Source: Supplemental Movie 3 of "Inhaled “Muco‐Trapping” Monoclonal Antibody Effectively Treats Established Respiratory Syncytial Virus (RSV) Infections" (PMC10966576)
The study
The authors prepare motavizumab, an antibody against the RSV F protein, with different amounts of the Fc sugar form G0F, and test how it affects RSV in human airway mucus and in infected animals.

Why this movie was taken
It belongs to the particle-tracking experiments comparing RSV in mucus without added antibody and with motavizumab of different G0F content. Purified, fluorescently labelled RSV (strain A2) is filmed in fresh mucus collected from patients' endotracheal tubes. The text cites this movie in a sentence comparing 0% G0F motavizumab with control mucus; it is probably the 0% G0F sample, but this is not certain. Adult or pediatric donor is not stated. Bright spots are labelled virus; the yellow is the only colour and the dye is not named. Single panel, 100x objective, 15 frames per second (66.7 ms apart), about 20 s. Nominally 0.156 µm per pixel, so about 80 µm across if uncropped. No scale bar or clock.

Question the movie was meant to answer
How do individual RSV particles in this mucus sample behave over about 20 s, and do they differ from one another?

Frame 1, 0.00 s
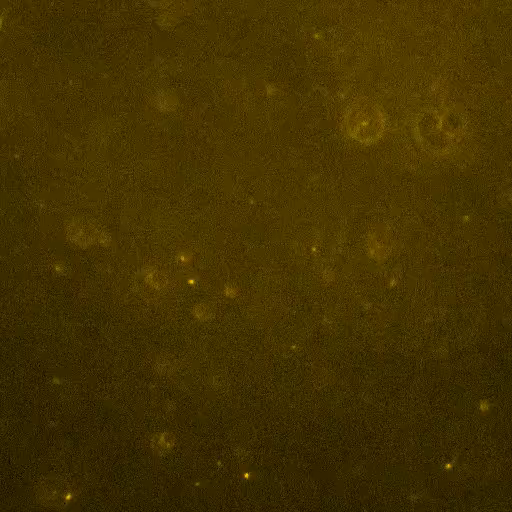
Airway mucus is a hydrated gel of long, cross-linked mucins, mainly MUC5AC and MUC5B, whose mesh can hold inhaled particles until cilia sweep them away. There are no beating cilia in this collected sample, so the gel acts on its own. RSV is an enveloped virus, with spherical particles of roughly 100-200 nm and longer filaments, carrying F and G glycoproteins on its surface. In other work, virions small enough to slip through mucus pores can diffuse in the fluid between mucin strands. Antibody bound to F can tether them, because many weak, short-lived Fc-mucin contacts add up on one virion, and the Fc sugar affects those contacts. This movie, probably with 0% G0F motavizumab, tests whether each virion stays caged or wanders.

At the start, labelled RSV is spread sparsely through the gel, mostly as separate points rather than one large aggregate, although a point blurred by diffraction could be one virion or a small cluster. The virus occupies several depths: about a dozen particles are compact, while faint discs and rings are probably virus out of focus, though cell debris is possible. One frame cannot separate trapped from mobile virions, nor show antibody binding.

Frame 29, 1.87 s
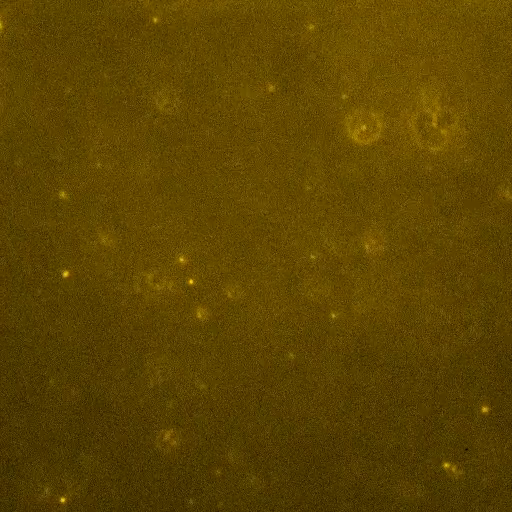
Individual virions are already behaving differently within this one mucus sample. One of a close central pair holds its place and stays sharp throughout, and its neighbour barely shifts, as expected for virus pinned to mucin or caged in a tight pore. Elsewhere, virions near the edges shift by roughly 1-2 µm (nominal scale) in differing directions. Since the pinned virion stays put, thermal diffusion explains this better than gel flow or stage drift.

Virus also moves in depth. Right of centre, a blurred disc condenses to a bright point by about 0.9 s, then blurs again with little sideways shift, while a bright virion near the bottom fades from view, probably leaving focus rather than being destroyed. This supports the earlier reading of at least some discs as out-of-focus virus. Fluid-filled pores of varied size could explain the mixture, as could uneven antibody tethering or particle size; neither pores nor antibody are labelled.

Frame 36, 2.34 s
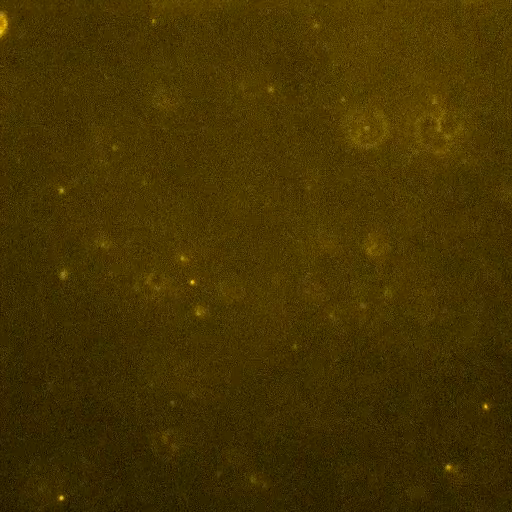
Over this half second the virions stay divided into held and wandering ones. The sharp central virion and its neighbour move no more than about 0.3 µm (nominal), so the same mucin tether or tight cage probably still holds. Below and to the right of centre, a faint virion travels about 1.5 µm, as expected for a particle in a more open, fluid-filled space, while most other compact ones shift only a few tenths of a micrometre.

Depth motion continues. The ringed object at upper right first tightens slightly, then widens from about 2.14 s while its centre barely moves, supporting defocused virus or a cluster rather than a hollow cell. Beside its irregular neighbour a virion sharpens near 2.21 s and then dims. The bright particle cut off by the left edge shows more of itself, but it could be moving into view as easily as spreading out of focus. Overall illumination flickers, so brightness alone is not evidence of movement. Half a second cannot distinguish lasting tethering from slow diffusion.

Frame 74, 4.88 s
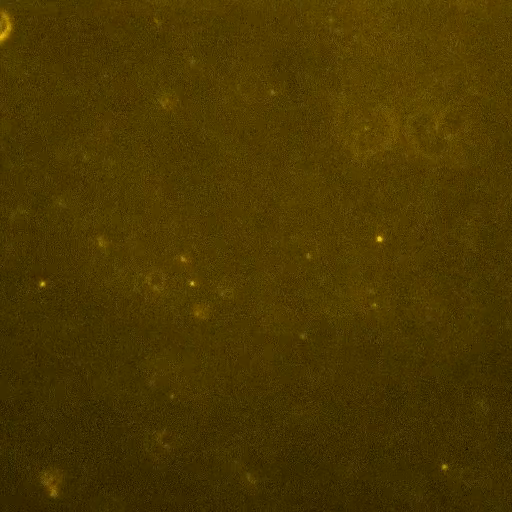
Held virions remain held while others keep exploring, so the gap between the two groups now outlasts a few seconds. The sharp central virion and its neighbour have barely left their starting sites in almost 5 s, favouring a lasting tether or tight cage over merely slow diffusion. Adhesion to the coverslip could look the same.

The virion right of centre, probably the one that sharpened earlier, returns to focus by 2.74 s and stays there. It jitters by a few tenths of a micrometre, then steps about 1 µm away, back and onward: a random walk, perhaps inside a roomy pore. At the left, a virion wanders about 3.6 µm, blurring and then refocusing, while the one above it shifts about 2 µm in a different direction, going in and out of focus before it dims, which argues against common flow.

The ringed objects at upper right and left edge all broaden with little lateral movement. This shared defocus could reflect slow gel or focus drift, so I would treat their depth motion as weaker evidence of free diffusion.

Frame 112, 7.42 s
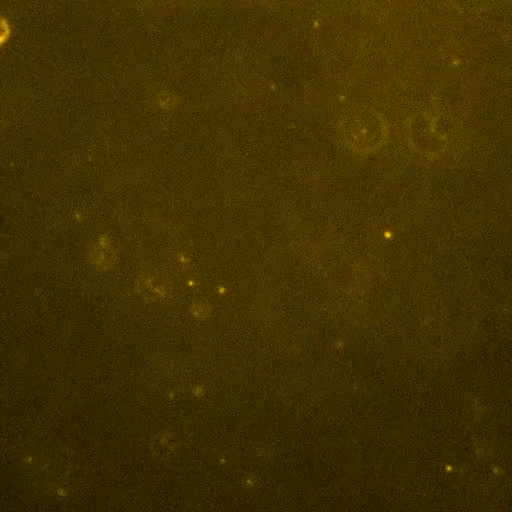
RSV keeps the same split between held and wandering particles past 7 s, and free virions now clearly exchange with virus at other depths. The sharp central virion and its neighbour still move only about 0.3 µm (nominal), which strengthens the case for a durable tether or tight cage.

Just to their right, a virion that was a faint disc comes into focus, blurs near 7.0 s and sharpens again, all within roughly 1 µm, as if rattling in a pocket. The bright virion right of centre also blurs near 6.15 s, refocuses, and ends about 1.5 µm away. The left-edge virion vanishes by 5.75 s, while others appear near the top and bottom right, so mobile virus probably crosses the focal plane.

The lower-left object resolves into two: a disc that fades and a point that persists.

One upper-right ring tightens at 5.28 s while its partner stays broad, and the central virion stays sharp, so whole-field focus drift explains less than I suggested.

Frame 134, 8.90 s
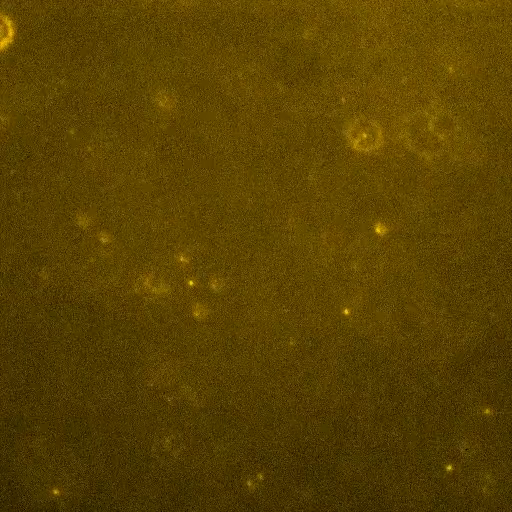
RSV in this mucus remains split, and the wandering virions keep passing through focus at different times and in different places. The sharp central virion still hardly moves, now for almost 9 s, and a bright virion near the lower-right edge also holds its site here, so durable holding is not confined to one spot. A mucin tether, a tight cage or adhesion to glass would all fit.

The virion just right of the central one stays sharp until about 8.4 s, then blurs by 8.63 s, ending roughly 1.4 µm away (nominal). This is still consistent with rattling in a pocket, though a slightly larger one than I estimated. The bright virion right of centre drifts a similar distance and softens. Meanwhile a new sharp virion appears below it between 8.63 and 8.90 s, probably arriving from another depth.

On the left, a broad disc spreads further and is lost by about 8 s, while the small virion beside it sharpens and stays mostly in focus until it blurs at 8.90 s. At upper right one ring tightens while its partner stays broad. These opposite changes argue for independent depth motion over focus drift.

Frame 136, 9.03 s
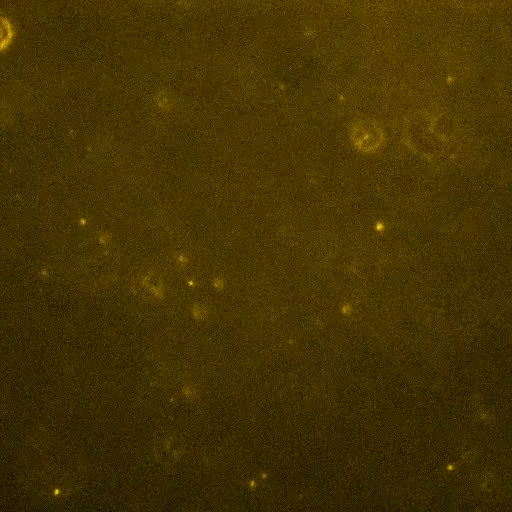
The most mobile RSV particles take long steps here, so some of the fluid between mucin strands may be close to watery. Near the upper-right corner a small virion travels about 1.7 µm (nominal) in 0.13 s, in two steps of roughly 0.8-0.9 µm. A 150 nm sphere in water would typically diffuse about 1.3 µm in that time, so it is probably in an open pore. Two steps that stand out because they are large cannot give a diffusion coefficient, and it hardly moved in the frame before. The sharp central virion and the bright one at lower right barely move, so this is not bulk flow.

Focus changes just as quickly. The small left-hand virion that had blurred at 8.90 s is a point again by 9.03 s, while its neighbour hardly changes. The bright right-of-centre virion and those at lower left and the bottom sharpen in the same 0.13 s, so a brief shared focus change could contribute. Against that, the new virion below the bright right-of-centre one softens, the right-edge virion fades into a faint disc and the central one looks the same.

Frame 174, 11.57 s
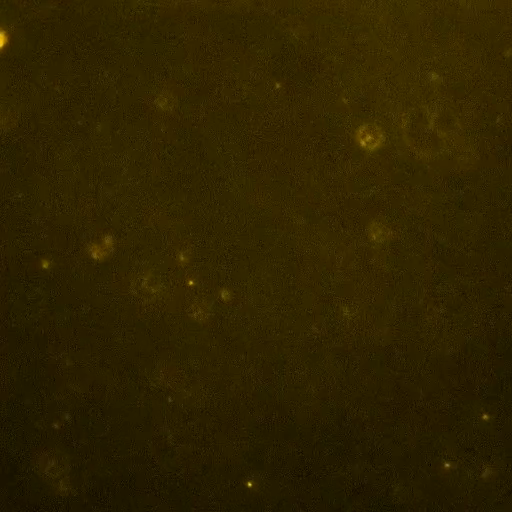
RSV behaviour here looks graded rather than simply held or free, because several virions move by an amount between the two. The virion just right of the central one sharpens by 9.90 s, then softens, ending about 2 µm (nominal) from where it was. That weakens my small fixed-pocket reading, yet a 150 nm sphere in water would typically diffuse about 5-6 µm in 2.5 s. Mucin obstruction, transient tethering or a larger particle could slow it. The fast upper-right virion also ends only about 2.5 µm away, never more than about 4 µm from its start, so its fluid is less open than its two long steps suggested.

The clearest depth excursion is in the left group: a broad disc contracts to a point by 10.3-10.7 s and broadens again by 11.57 s, moving about 1.5 µm sideways. Meanwhile the bright right-of-centre and lower-left virions spread out of focus as the upper left-edge ring tightens.

The central virion is still pinned after 11.6 s, and the lower-right one stays within roughly 0.8 µm. Illumination dims by the end, so I would not count faint spots that vanish as departures.

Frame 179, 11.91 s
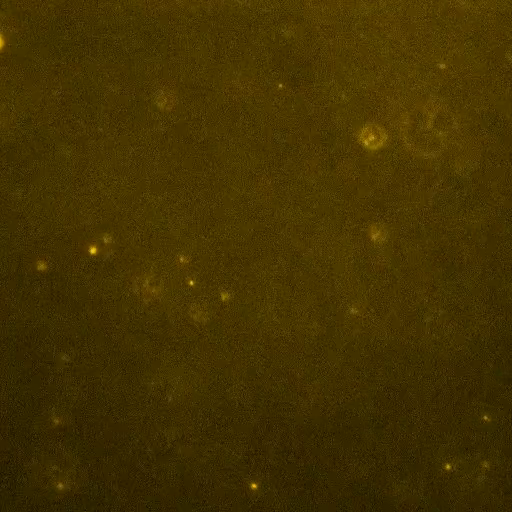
RSV again spans a wide mobility range in a third of a second, from pinned virions to one taking a long run. The small virion near the upper-right corner travels about 2 µm (nominal), close to what a 150 nm sphere would typically diffuse in water. Yet over the preceding 2.5 s the same virion covered less than water would allow, so this is probably one favourable run in partly obstructed fluid rather than proof of an open channel. Its steps mostly run one way, which chance or a small local flow could explain. A faint virion below and right of centre moves just over 1 µm, while the sharp central virion barely moves and the held one at lower right shifts only about 0.3 µm. Left-hand virions drift the opposite way, which argues against flow of the whole sample.

In the left group, the broad disc collapses to a bright point by 11.77-11.84 s, about 0.8 µm away, while its partner stays blurred and the virion further left softens. The lower-left point also sharpens. A small focus shift could contribute, but the opposite change further left favours independent depth motion. Illumination recovers, so virus that seems newly visible may not have just arrived.

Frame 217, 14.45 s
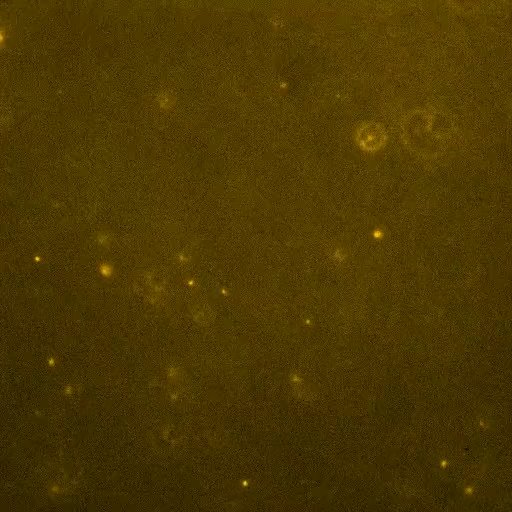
RSV particles that share the focal plane differ here in how far they wander. The right-of-centre disc condenses to a sharp point by 12.78 s and stays in focus to the end; it strays up to about 1.3 µm (nominal) but ends only about 0.5 µm from its start, as if loosely caged. By contrast, the bright point in the left group spreads into a disc, then condenses again by 14.45 s about 3.7 µm away, below the 5-6 µm typical in water. That fits obstructed wandering, though one track is weak evidence.

Traffic through focus continues: the fast upper-right virion is gone by 12.31 s without matching dimming, while virions sharpen below centre and at lower left.

The central virion remains pinned past 14 s. The lower-right one holds until about 13.6 s, then shifts, ending roughly 0.9 µm away, so "durable holding" was too strong for it. A slipping tether, a yielding cage or local gel movement could explain this.

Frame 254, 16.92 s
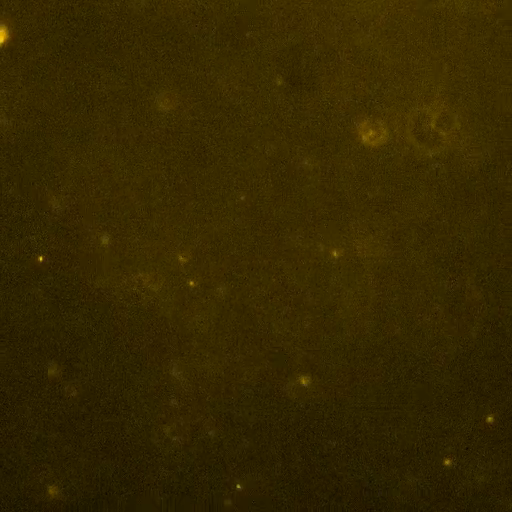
RSV that seemed loosely caged leaves the focal plane, so my reading of the bright right-of-centre virion was too strong. That virion blurs within 0.4 s and becomes a broad disc, its centre shifting about 1 µm (nominal) by 16 s and perhaps 2 µm by the end. Focus is shallow under a 100x lens, so a micrometre or two of depth movement, no more than the sideways shift, would probably give such a disc. The faint disc about 7 µm away condenses to a point by 14.85 s and then stays within about 1.3 µm.

I should also correct an argument: opposite focus changes alone do not exclude focus drift, because particles at different depths could show them. The better control is the central virion, which stays sharp and shifts only about 0.2 µm, now for almost 17 s.

In the left group, the bright virion spreads from about 15.25 s and is lost, while its partner tightens by 16.52 s. The leftmost virion shifts about 1 µm and partly returns, suggesting partial confinement. Illumination dims sharply at the end, so faint virus there may be hidden rather than gone.

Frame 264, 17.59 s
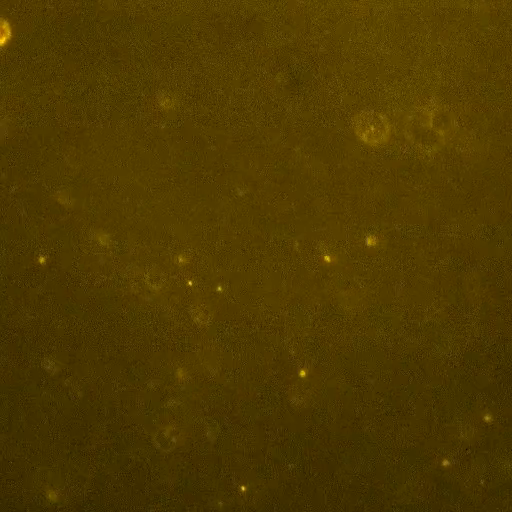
RSV particles keep exchanging between depths, and the bright right-of-centre virion now seems to return to the focal plane. It is a broad disc until 17.46 s and a compact spot by 17.59 s, about 1.8 µm (nominal) from where it was last sharp nearly 3 s earlier. A 150 nm sphere in water would typically move about 6 µm in that time, so this fits obstructed wandering in three dimensions. Defocus leaves its identity uncertain, and free diffusion could give one such return by chance.

The point beside it shifts about 1.5 µm, so any cage or tether there is probably loose. The virion just right of the central one sharpens by 17.39 s with little sideways movement, while the one below and to the right of centre sharpens, then steps about 0.7 µm at the end.

The central virion remains pinned, moving about 0.2 µm, and the lower-right one shifts only about 0.4 µm. Brighter illumination helps faint virus show, but cannot turn a disc into a point.

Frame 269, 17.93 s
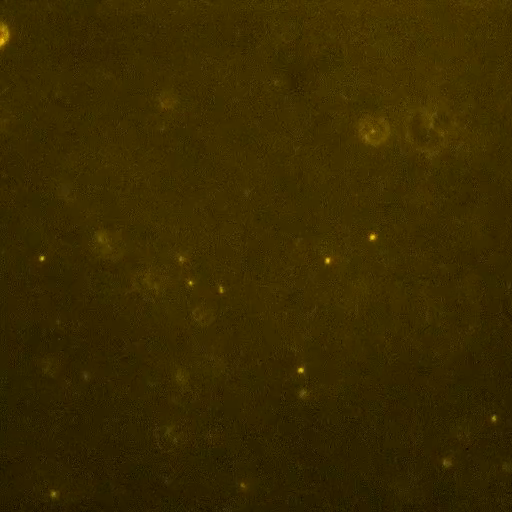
RSV makes short excursions in depth and sideways together, and several virions settle into focus within a third of a second. The upper of the right-of-centre pair tightens to a point by 17.86 s after shifting about 0.8 µm (nominal), and its partner softens briefly and recovers almost in place. The right-edge virion blurs, then sharpens about 1 µm away. Below and right of centre, a virion moves roughly 1 µm by 17.79 s and partly returns, while the faint disc beneath it condenses to a spot. That reversal fits a mucin cage, but free diffusion could also produce it.

The central virion moves only about 0.1 µm, so it is still pinned. Other virions, at the bottom and lower right, soften as the left-hand disc broadens. A small focus shift could contribute, because virus at different depths would respond oppositely, so these many simultaneous changes are weak evidence for independent motion. Illumination also dims, but that cannot explain the sharpening.

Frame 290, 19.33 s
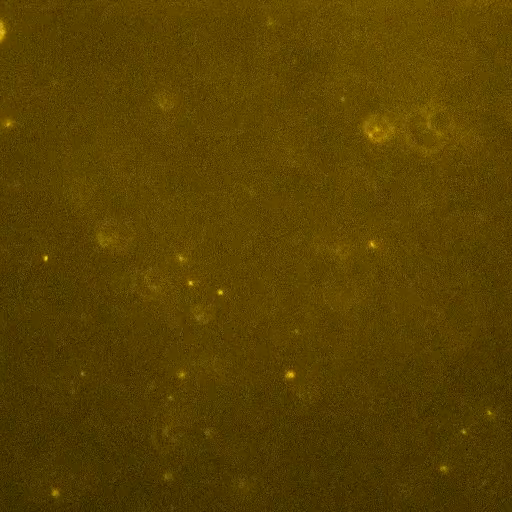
RSV stays heterogeneous to the end of this nearly 20 s record, from a pinned virion to ones that wander sideways and in depth. The central virion shows no clear net shift, so its tether, tight cage or adhesion to glass has held for about 19 s.

The virion below and right of centre drifts about 2.5 µm (nominal) by 18.86 s, then turns back, ending 1.8 µm from its start. A 150 nm sphere in water would typically diffuse about 4 µm in 1.4 s, so mucin may obstruct it, though one track cannot show that.

The right-of-centre pair separate in behaviour: the lower one shifts over 1 µm and defocuses by 18.39 s, while the upper stays sharp until about 18.60 s, blurs, and refocuses roughly 1.2 µm away. This staggered timing fits independent depth motion. Lower-right virions also shift about 1 µm, probably in loose cages.

The virions clearly differ, but without the control movie none of this can be assigned to antibody.

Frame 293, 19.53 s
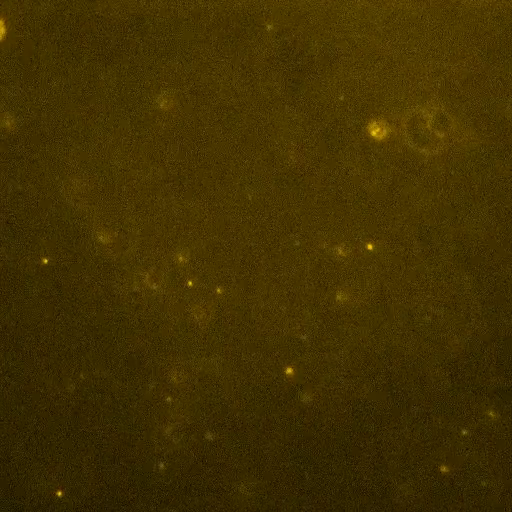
RSV shows much of its mobility range again in just 0.2 s, so the mucus still contains both holding sites and more open fluid. A faint virion near the bottom, left of centre, travels about 1.8 µm (nominal), close to the 1.6 µm typical for a 150 nm sphere in water. Yet in the second before, the same virion stayed within about 1.3 µm, where water would typically allow about 3.6 µm. This is therefore probably a favourable run between obstructions, and its three steps running roughly the same way could be chance or local flow. The central virion shifts only about 0.1 µm and stays sharp, and the virion at lower right barely moves, so the whole sample is not flowing.

Depth exchange continues: below the right-of-centre pair, a virion becomes visible only at 19.53 s despite dimmer illumination, so it probably came into focus. The upper of that pair and the lower-left virion sharpen, while the left-edge virion blurs. At upper right, one ring tightens as its partner stays broad. A slight focus shift could contribute, since particles at different depths would respond differently.

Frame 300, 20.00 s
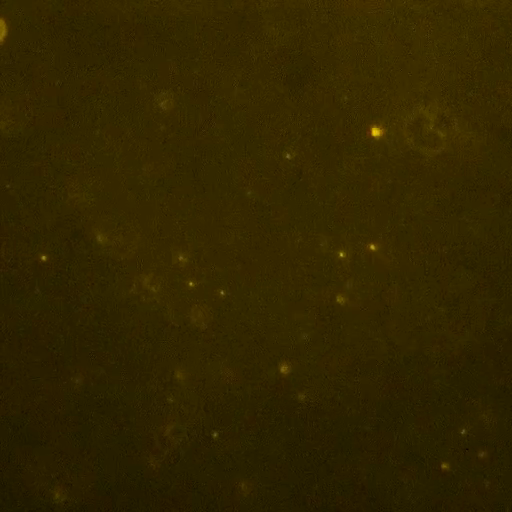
RSV ends the record as it began, with held virions sharing the mucus with ones that move freely in depth. The central virion shifts only about 0.1 µm (nominal), so it stayed held for the full 20 s, by mucin, a tight cage or the glass. Its right-hand neighbour moves about 0.8 µm, less than the 2.3 µm typical for a 150 nm sphere in water, consistent with obstruction.

Virus also keeps entering the focal plane: one virion appears above centre at 19.93 s and remains visible despite dimming, and another appears at lower right by 19.67 s. The lower-left virion becomes a disc almost in place between 19.67 and 19.80 s, just as the blurred virion in the right-of-centre group sharpens. That shared timing leaves a small focus shift possible. The bright ring at upper right condenses only at 20.00 s, after wavering, while its partner stays broad.

These virions clearly differ, but size, pores and antibody tethering remain unseparated.

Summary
RSV moves through airway mucus by thermal diffusion, while mucin strands, pore size and any bound antibody can set how far each particle goes. No cilia act in this collected sample. From 0.00 to 20.00 s the sharp central virion stayed within about 0.4 µm (nominal) and its upper neighbour barely moved, so both were held by mucin, a tight cage or the glass. The virion just right of them changed focus repeatedly and wandered 1-2 µm, yet was still near its start at 20 s; a 150 nm sphere in water would typically have diffused about 15 µm. A typical virion followed for a second or more moved about 0.8 µm in 1 s, against 3.6 µm in water. Small virions at 8.90-9.03, 11.57-11.91 and 19.33-19.53 s made runs as long as water would allow, but the first two runs belong to one upper-right virion that averaged only about 2.5 µm in 1 s, roughly half the diffusivity expected in water. Distant virions moved independently, so the whole sample was not flowing. Many particles also moved through focus, such as the upper-right ring that condensed to a point by 20.00 s. Focus changes were mostly unrelated from virion to virion, though a small shared shift may have contributed to some.

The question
The movie answers this partly. RSV particles clearly differ: some are held for 20 s (the central virion at 0.00, 7.42, 11.91, 17.59 and 20.00 s), some wander within 1-3 µm (the right-hand neighbour and, if it is the same particle, the bright right-of-centre virion from 7.42 s), and a few approach half the mobility expected in water before leaving focus. The range looks graded rather than two-state. The proportions are not established, because held particles are easiest to follow and fast ones leave quickly. Flickering illumination hides faint virus, and spots may be clusters. The movie shows neither antibody nor mucin. Of the paper's two companion movies, one shows nearly every spot held (about 0.1 µm in 1 s) and the other shows virus about as mobile as here (about 1.0 µm). Their treatments are not identified here, so this movie cannot show an effect of 0% G0F motavizumab.

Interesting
1. Most virus that can be followed here is slowed but not trapped. Its median diffusivity, about 0.17 µm²/s, is close to the 0.23 µm²/s reported for SARS-CoV-2-like particles in human airway mucus with an antibody that does not bind them; a binding antibody cut mobility about tenfold (PMC9537933). If this is the 0% G0F sample, that antibody probably tethered little of the visible virus. I have moderate confidence in the mobility and low confidence in the cause. Blinded tracking of each antibody form in mucus from one donor would test it.

2. Fast and held virions coexist within tens of micrometres. The mucus probably has fluid pockets within the mesh, but particle size or antibody number could also sort them; in other work most released RSV is filamentous (PMC6116276), and a filament diffuses more slowly than a sphere. I am fairly confident of the difference, not its cause. Inert PEG-coated beads of known sizes, filmed with virus and labelled antibody, would separate these.

3. Holding probably occurs at several depths: the faint upper-left disc keeps its site and blur throughout, which glass adhesion of the sharp central virion would not explain. I am moderately confident of the disc's position, less so that it is virus rather than debris. Filming well away from the glass, with a second viral label and mucolytic treatment, would test mucin holding.

